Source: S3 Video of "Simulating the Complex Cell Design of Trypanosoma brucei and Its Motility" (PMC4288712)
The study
The authors build a computer model of the flagellate parasite Trypanosoma brucei, an elastic network cell body with an attached flagellum in a simulated viscous fluid (multi-particle collision dynamics), and compare it with live cells filmed by high-speed microscopy.

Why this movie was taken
It puts a real cell beside the model of the bloodstream form. Top panel: a live bloodstream-form trypanosome in culture medium, transmitted light, no fluorescent marker, recorded at 500 frames per second. Bottom panel: the simulated trypanosome, with the cell body in red and the flagellum in blue. In the model, a sinusoidal bending wave is imposed along the flagellum. In this form the posterior end of the body is thick, the anterior end is thin, and the flagellum is attached along the body and extends freely beyond the anterior tip. No clock or scale bar is visible in the supplied frames, and the playback speed is not stated; many movie frames are repeats.

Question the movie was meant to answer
How do the path, rotation and changes of body shape of the model compare with those of a real swimming cell?

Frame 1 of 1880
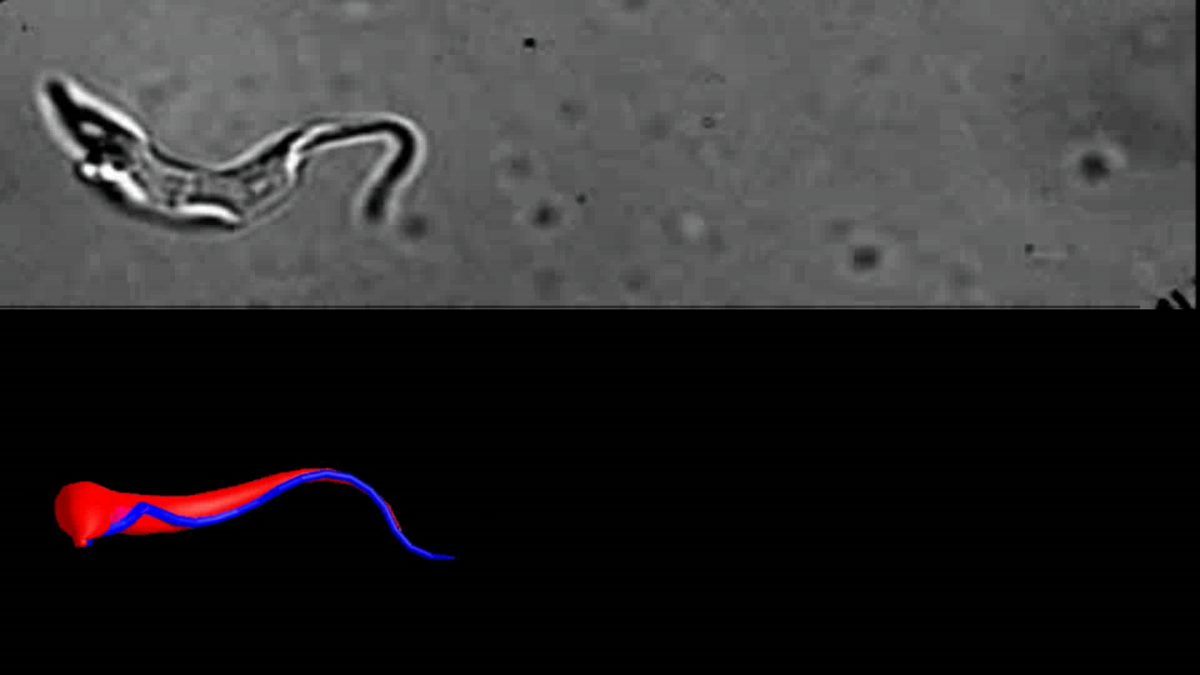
A trypanosome swims by bending its whole body with one attached flagellum. In *T. brucei*, the flagellum emerges from a pocket near the posterior end and is held along the cell by an attachment zone, following a partly helical course. Dynein motors slide the axoneme's microtubules against one another to make the bends, and the paraflagellar rod alongside adds stiffness. Beneath the membrane, a microtubule corset makes the body elastic and resists the deformation. At this scale viscosity dominates, so the cell moves only while it beats. Known forward swimming uses waves running from the anterior tip toward the base, which pull the cell flagellum-first, and the oblique attachment makes it rotate. The movie tests whether an imposed wave on an elastic body is enough to reproduce this.

The live cell is already strongly deformed: its thick posterior and mid-body curve one way, and its thin anterior folds into a sharp hook, so bending extends well into the body. The model's flagellum crosses the body obliquely and bends its slender anterior more gently; the close-up shows the body tapering out before the free flagellar tip. The stiff, thick posterior probably bends less in both. One frame cannot show wave direction, swimming or rotation.

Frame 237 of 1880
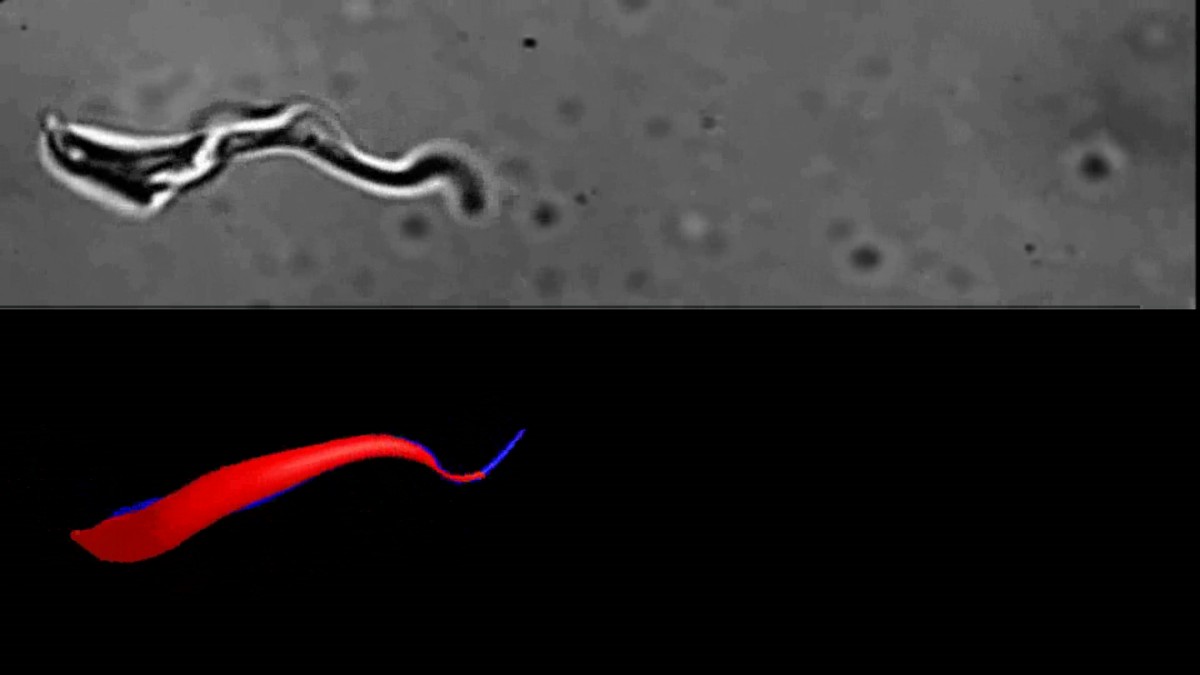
The live cell starts almost stalled and then settles into a tip-to-base beat. Its anterior hook first opens outward, so that bend leaves over the tip instead of running toward the base, and the body makes no headway. In other recordings base-to-tip waves oppose forward swimming (PMC4752354), although simple unfolding could look similar here. The thin end then hooks again, and about three bends run from the tip back into the mid-body. The tip reaches further ahead mainly because the cell has unfolded, as the posterior end has hardly advanced. The model sends about five bends in the same direction and also creeps forward only slightly.

The model clearly rolls about its long axis: its flagellum passes from the near face, over the edge, to largely behind the body. Oblique attachment probably turns part of the bending into this torque. The live cell's changing outline fits rolling too, but could be bending out of focus.

The live posterior swings up sharply against the mid-body before straightening, which weakens my suggestion that it bends less; the model stays smoother, its thick body hardly following single bends.

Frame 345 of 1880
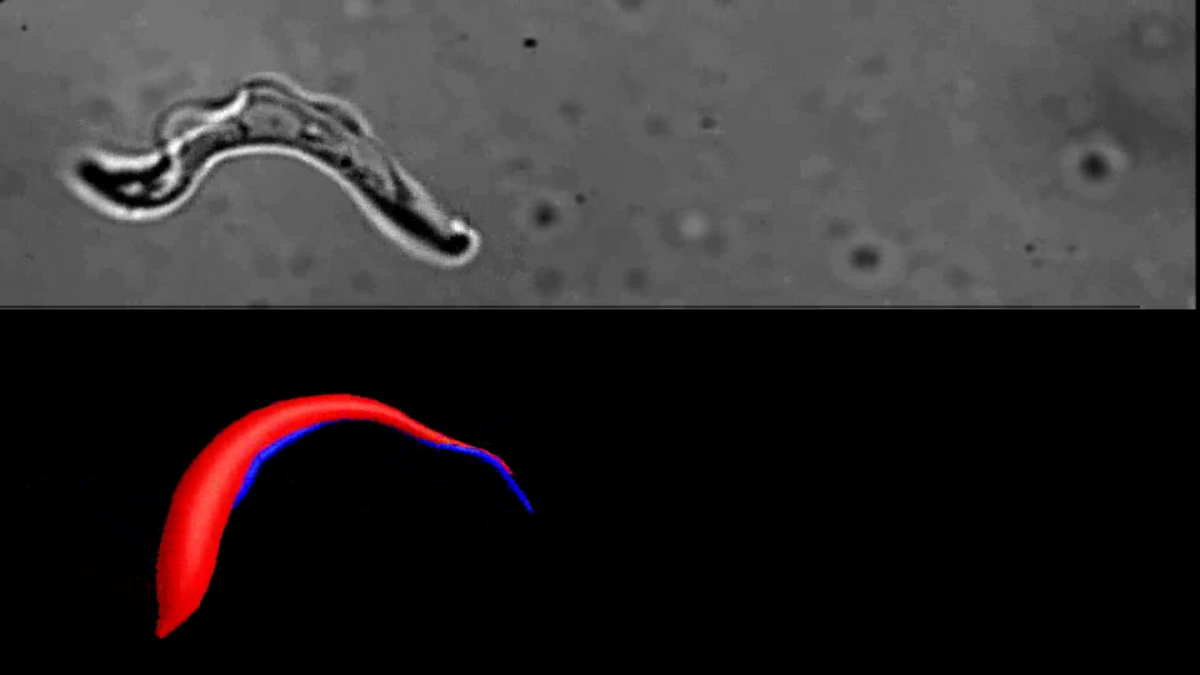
Both swimmers keep sending bends from the anterior tip toward the posterior, about two beats each. In the live cell, a crest near the thin end shifts back to the mid-body as the cell arches; in the model, crests start near the free tip and pass into the body, the tip reversing as new bends form. This fits the known pulling stroke.

A slower change rides on this beat: both bodies bow into a deepening arch. The model's flagellum now lies on the concave side and no longer shows beyond the posterior's opposite edge, so the body has kept rolling. Rolling probably turns the curved body more side-on, adding to true bending. The live flagellum probably forms the fine ripples along the convex edge, shorter than the body arch, suggesting that the stiffer body smooths its waves. The posterior ends draw forward while the tips gain little, so this is largely arching rather than travel.

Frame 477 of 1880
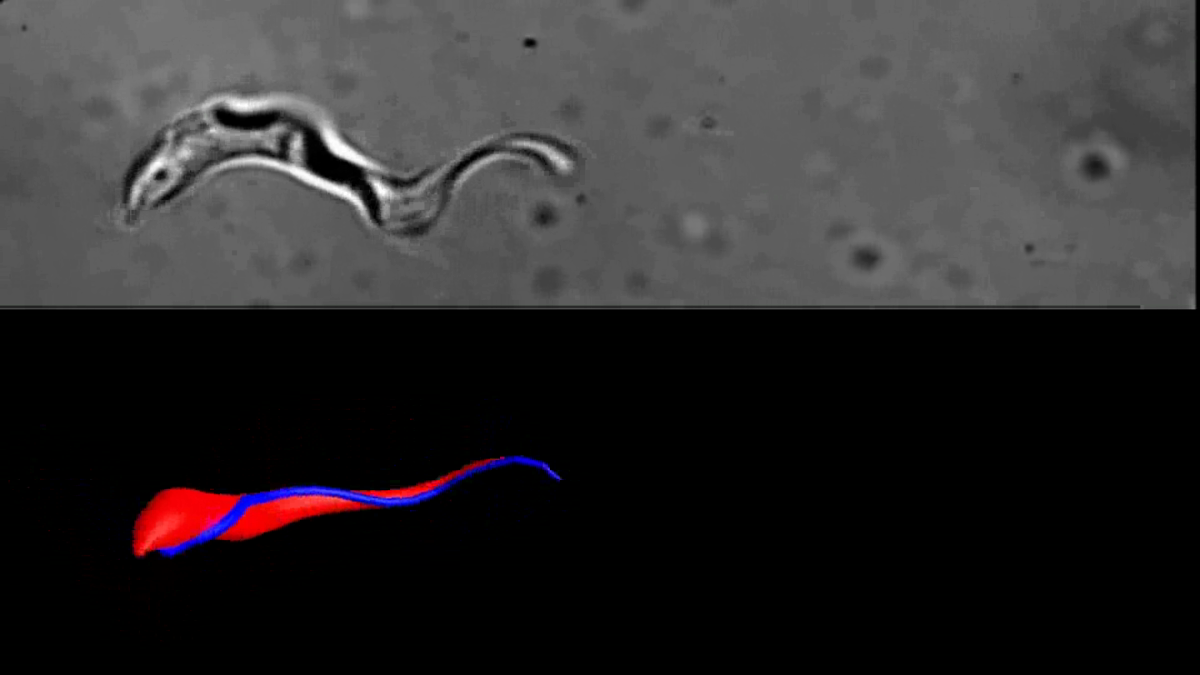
The anterior flagellum beats quickly while the thick body reshapes more slowly. The live cell's thin anterior unfolds and reverses repeatedly between opposite hooks and S-shaped bends, and each bend moves back into the mid-body, so the beat still runs from tip to base: a little over two beats here, against about three in the model. Yet the mid-body arch persists and the posterior hook straightens, then turns the other way. Slimness probably lets the anterior follow each beat, whereas the stiffer, high-drag body smooths it. The blunt front in the previous frame was probably a folded or foreshortened anterior, so its emergence exaggerates the tip's gain, but the posterior and the body's centre both move forward by about a tenth of a body length, a small true advance.

The model's arch collapses as its flagellum comes from the concave edge onto the near face, crossing the body obliquely as at the start. This fits roughly one full roll, if the direction stayed constant. Its posterior looks short and rounded, so a still-curved body probably tilts along the line of sight. The live cell's shifting contrast is compatible with rolling but does not prove it.

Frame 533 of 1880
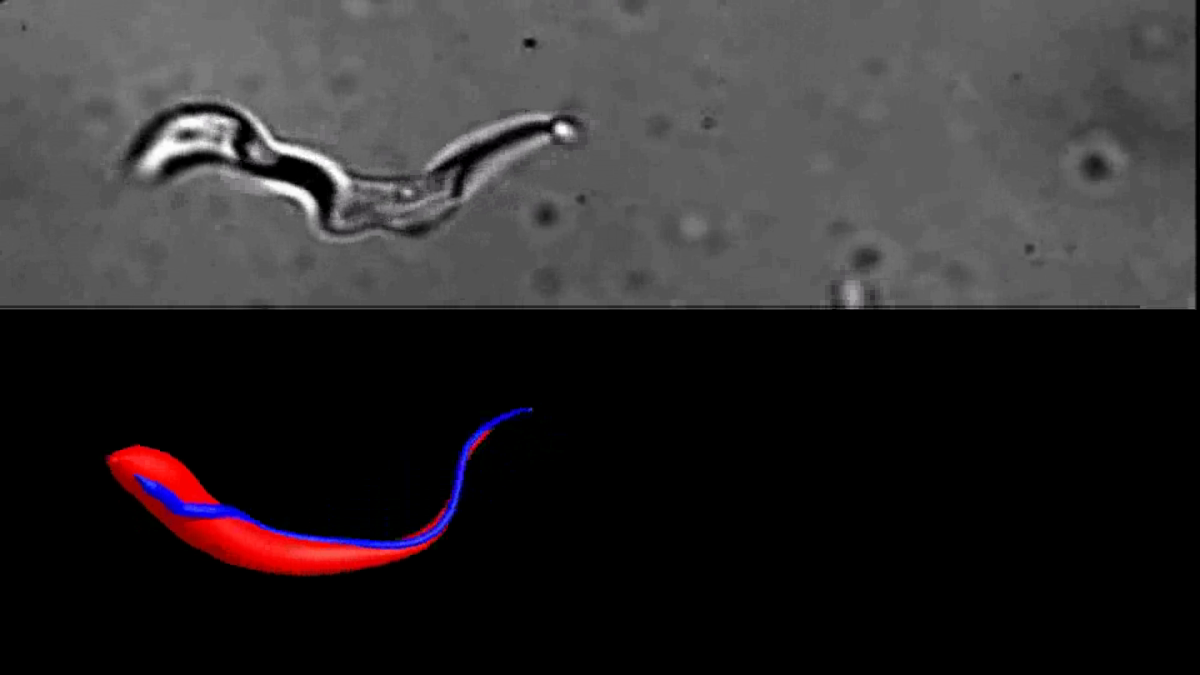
Both swimmers now show the tip-to-base beat more clearly. In the live cell, a bend forms at the anterior tip, which hooks and folds back on itself, then shifts stepwise into the body as the tip swings out straight. Behind it, the posterior arch tightens, leaving the cell S-shaped. In the model, successive bends likewise pass from the free flagellum into the attached part, losing amplitude over the thick body, probably because its stiffness and drag resist bending.

The model's roll continues: its flagellum moves from the near face to the concave edge as the posterior swings from one side to the other and a deep bow reopens. This suggests a slowly changing body curvature carried around by the roll, rather than a bow made afresh by each beat. The posterior also lengthens, supporting the earlier tilt reading.

Neither swimmer gains ground. The live posterior stays in place, and the model's slight backward shift is probably recoil plus reorientation. The live tip's final bright spot probably means it points along the line of sight, compatible with three-dimensional bending.

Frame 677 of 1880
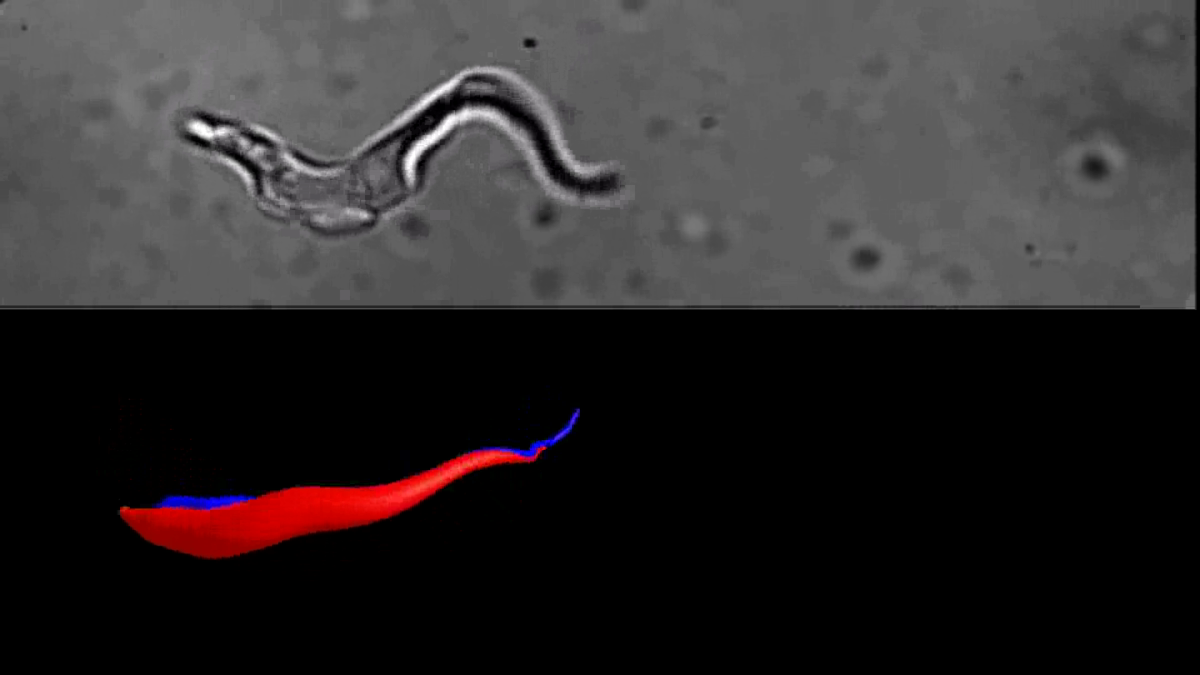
Both swimmers keep sending bends from the anterior tip toward the base, and the live cell makes a small true advance. Twice its thin tip hooks, and a crest then appears farther back as the tip swings the opposite way, consistent with a tip-to-base beat. The last crest is broad and deep, while the thick mid-body holds its curve. Behind it, the posterior hook opens and the blunt end follows forward. Posterior and tip both gain about a tenth of a body length, so unfolding alone is an unlikely cause. Spread over about two and a half beats, this is a short step per beat, as expected where inertia is negligible and the cell moves only while each beat pushes (PMC3499580).

The model's flagellum passes from the near face over the concave edge until only a strip shows beyond the posterior. This repeats the earlier sequence, supporting a continuing roll in one direction. The bow flattens with it, probably because rolling turns the curvature toward the line of sight. Its tip gains more than its posterior, so much of that is straightening. A bright ridge along the live mid-body's convex side may be flagellum, but cannot establish its roll.

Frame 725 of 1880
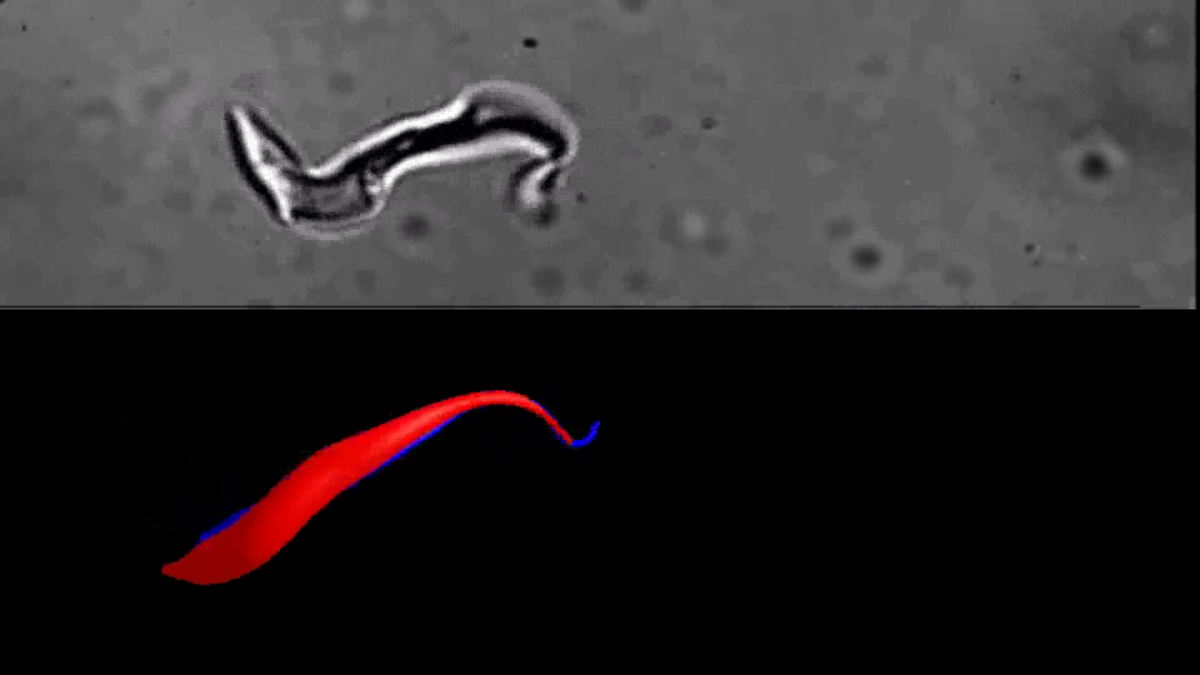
Both swimmers complete roughly one beat, showing the tip-to-base wave most clearly yet. In the live cell, the thin tip bends one way and that bend shifts back and fades into the body; an opposite bend then forms at the tip, deepens and folds it into a hook. The model repeats this order, but its bends stay shallower and flatten into a shoulder over the thick body.

The live posterior behaves differently: its bend stays in place and tightens until the blunt end stands almost at right angles. The thick region is therefore flexible, but seems to follow a slower curvature, perhaps set by rolling. The end's narrower, sharper outline fits rolling without proving it.

The model's flagellum now shows along opposite edges of the posterior and mid-body, so it must cross behind the body, as continued rolling predicts. The live cell makes no clear advance, because its posterior swings forward while its tip folds back. The model gains slightly, posterior more than tip, partly through arching and reorientation.

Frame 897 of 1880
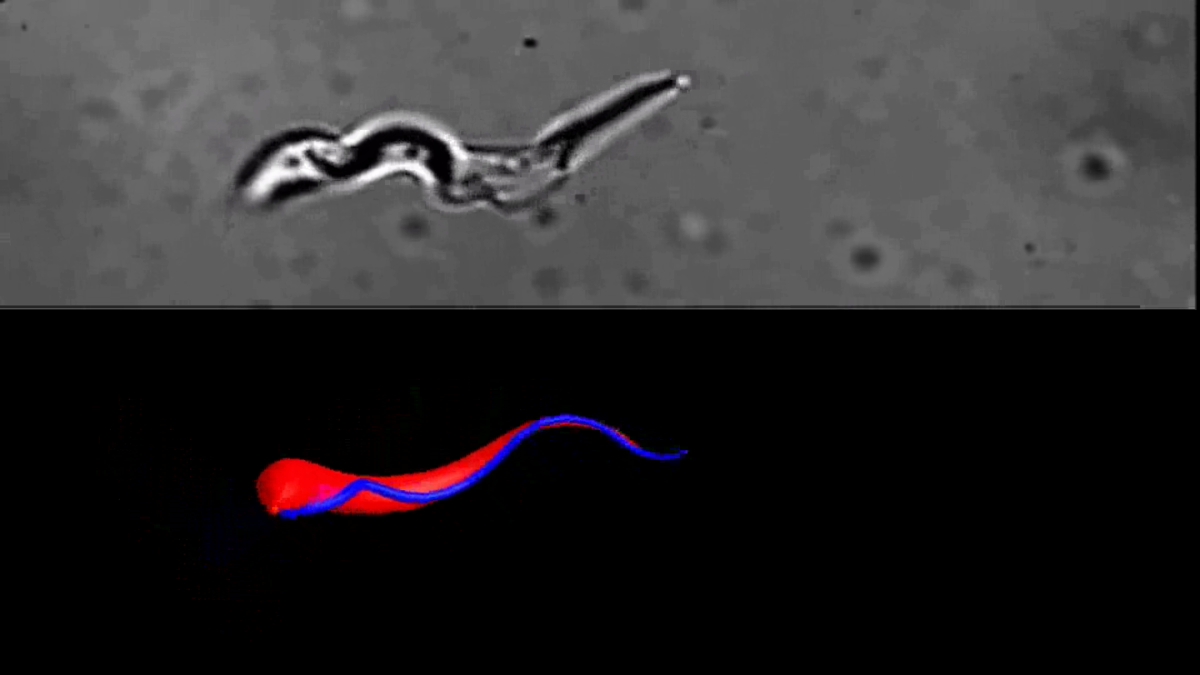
Both swimmers are rolling, and the live cell now gives its best evidence for it. Its upswung posterior drops, shrinks to a rounded, ringed end as if pointing along the line of sight, then re-emerges and bends to the opposite side. A curved posterior carried through about half a turn would do this, supporting my earlier suggestion, though bending out of plane remains possible.

The model's flagellum comes from behind the body along the concave edge onto the near face, while the posterior foreshortens and rounds, as it did at frame 477. This suggests about one more roll, spanning several of the faster beats.

The model's bow briefly sharpens almost to a right angle, probably where a flagellar bend adds to the body's curvature, so the thick body does not always smooth the wave.

The live tip reverses about three times and ends extended. Much of its reach is unfolding, since the posterior end hardly advances from its upswung position, but the body's centre also moves forward by almost a tenth of a body length, so part is true advance. The model advances by about a sixth, with foreshortening exaggerating its posterior's gain.

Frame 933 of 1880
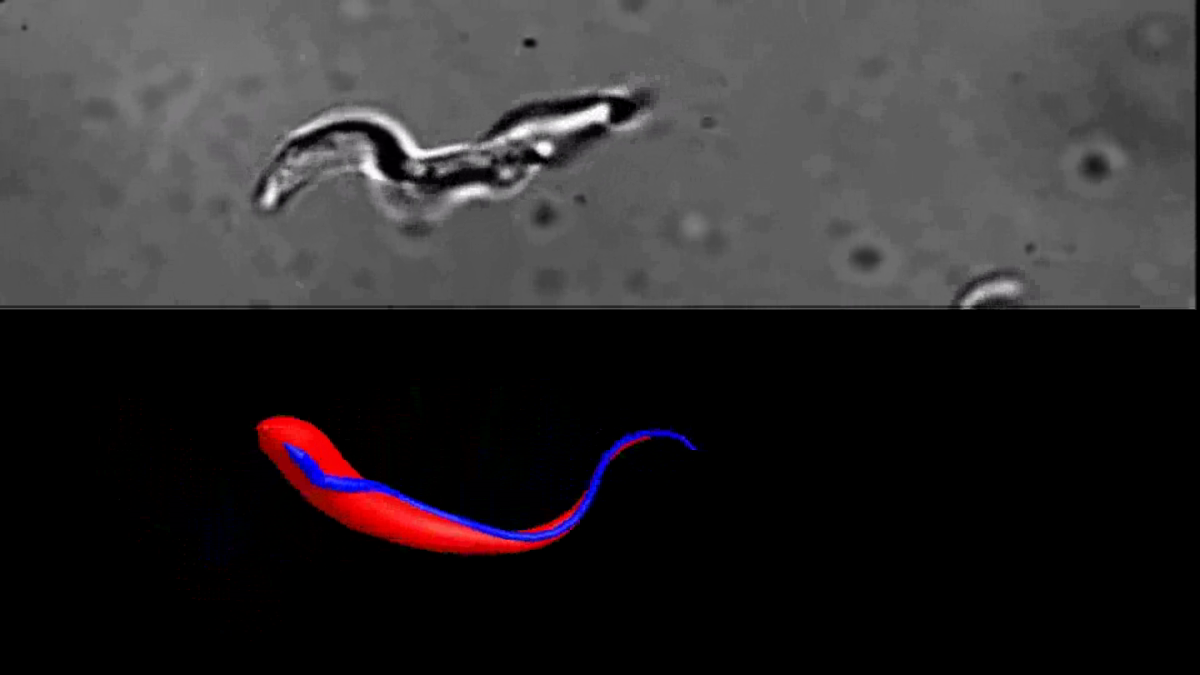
Both swimmers carry most of one beat from the anterior tip toward the base, and the live thick body now clearly takes part. Its mid-body crest and the opposite bend ahead both shift toward the posterior, so the bend that stayed in place at frame 725 is not how this region always behaves. The thin tip first reaches out, then shortens to a rounded end and lies back along the body, probably folding partly out of plane. The blunt posterior slims to a tapered end as its ringed look fades, which fits more rolling, and it gains barely any ground.

In the model, one crest flattens as it enters the thick body, a trough follows it, and a new crest forms at the tip. The flagellum's base moves from the edge onto the near face while the posterior swings up and a deep bow reopens, much as after frame 477. This supports a body curvature turned into view by each roll, with the flagellar bend adding to it. The model makes no net advance.

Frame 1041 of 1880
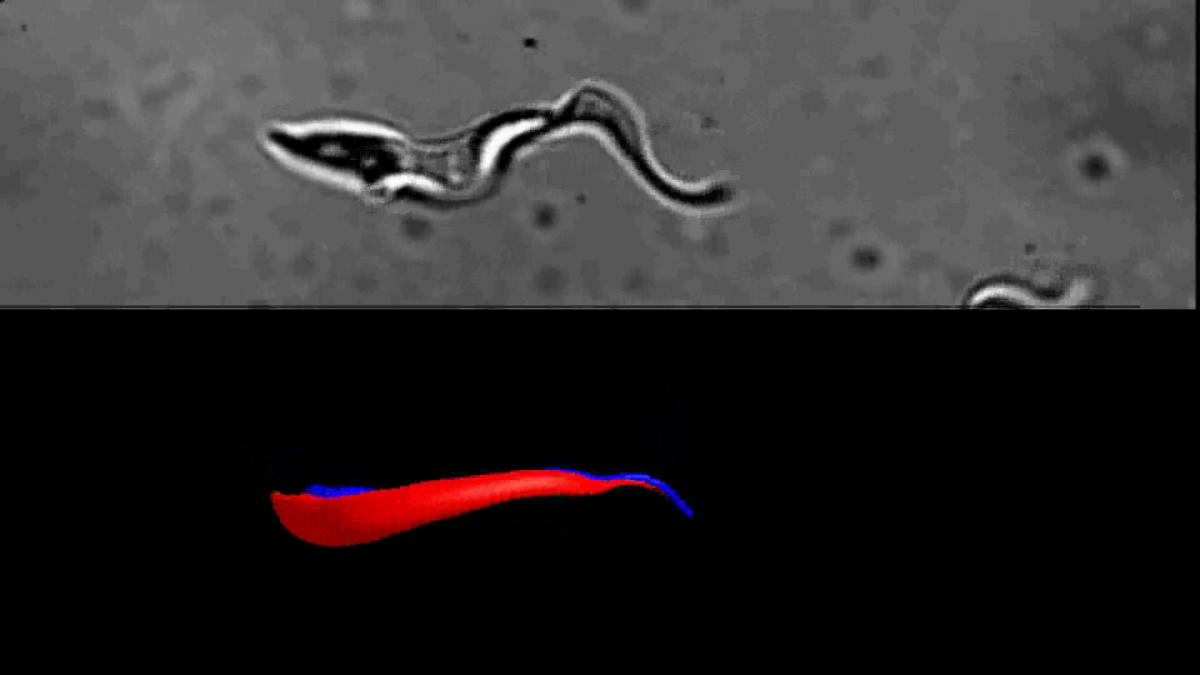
Rolling now changes both bodies more than travel does. The live posterior stays hooked and narrow through about one beat, then quickly becomes a straight, broad spindle. A curved, flattened region turned to a new face would look like this, though active unbending is also possible. Meanwhile its anterior hooks at the tip, and the crest appears farther back as the end swings the opposite way; this happens twice, in keeping with the tip-to-base beat. The tip's large gain is mostly unfolding, as the posterior barely moves, but the body's centre advances by about seven percent of a body length, a few percent for each beat.

The model's flagellum slides from the near face over the concave edge until only a strip shows beyond the posterior, as at frame 677. That suggests another full roll, and the bow again flattens with it, supporting a body curvature carried around by rotation. During this flattening, a brief S-bend crosses the thick body, so the flagellar wave still deforms it. The model's centre also creeps forward by about five percent, partly through straightening.

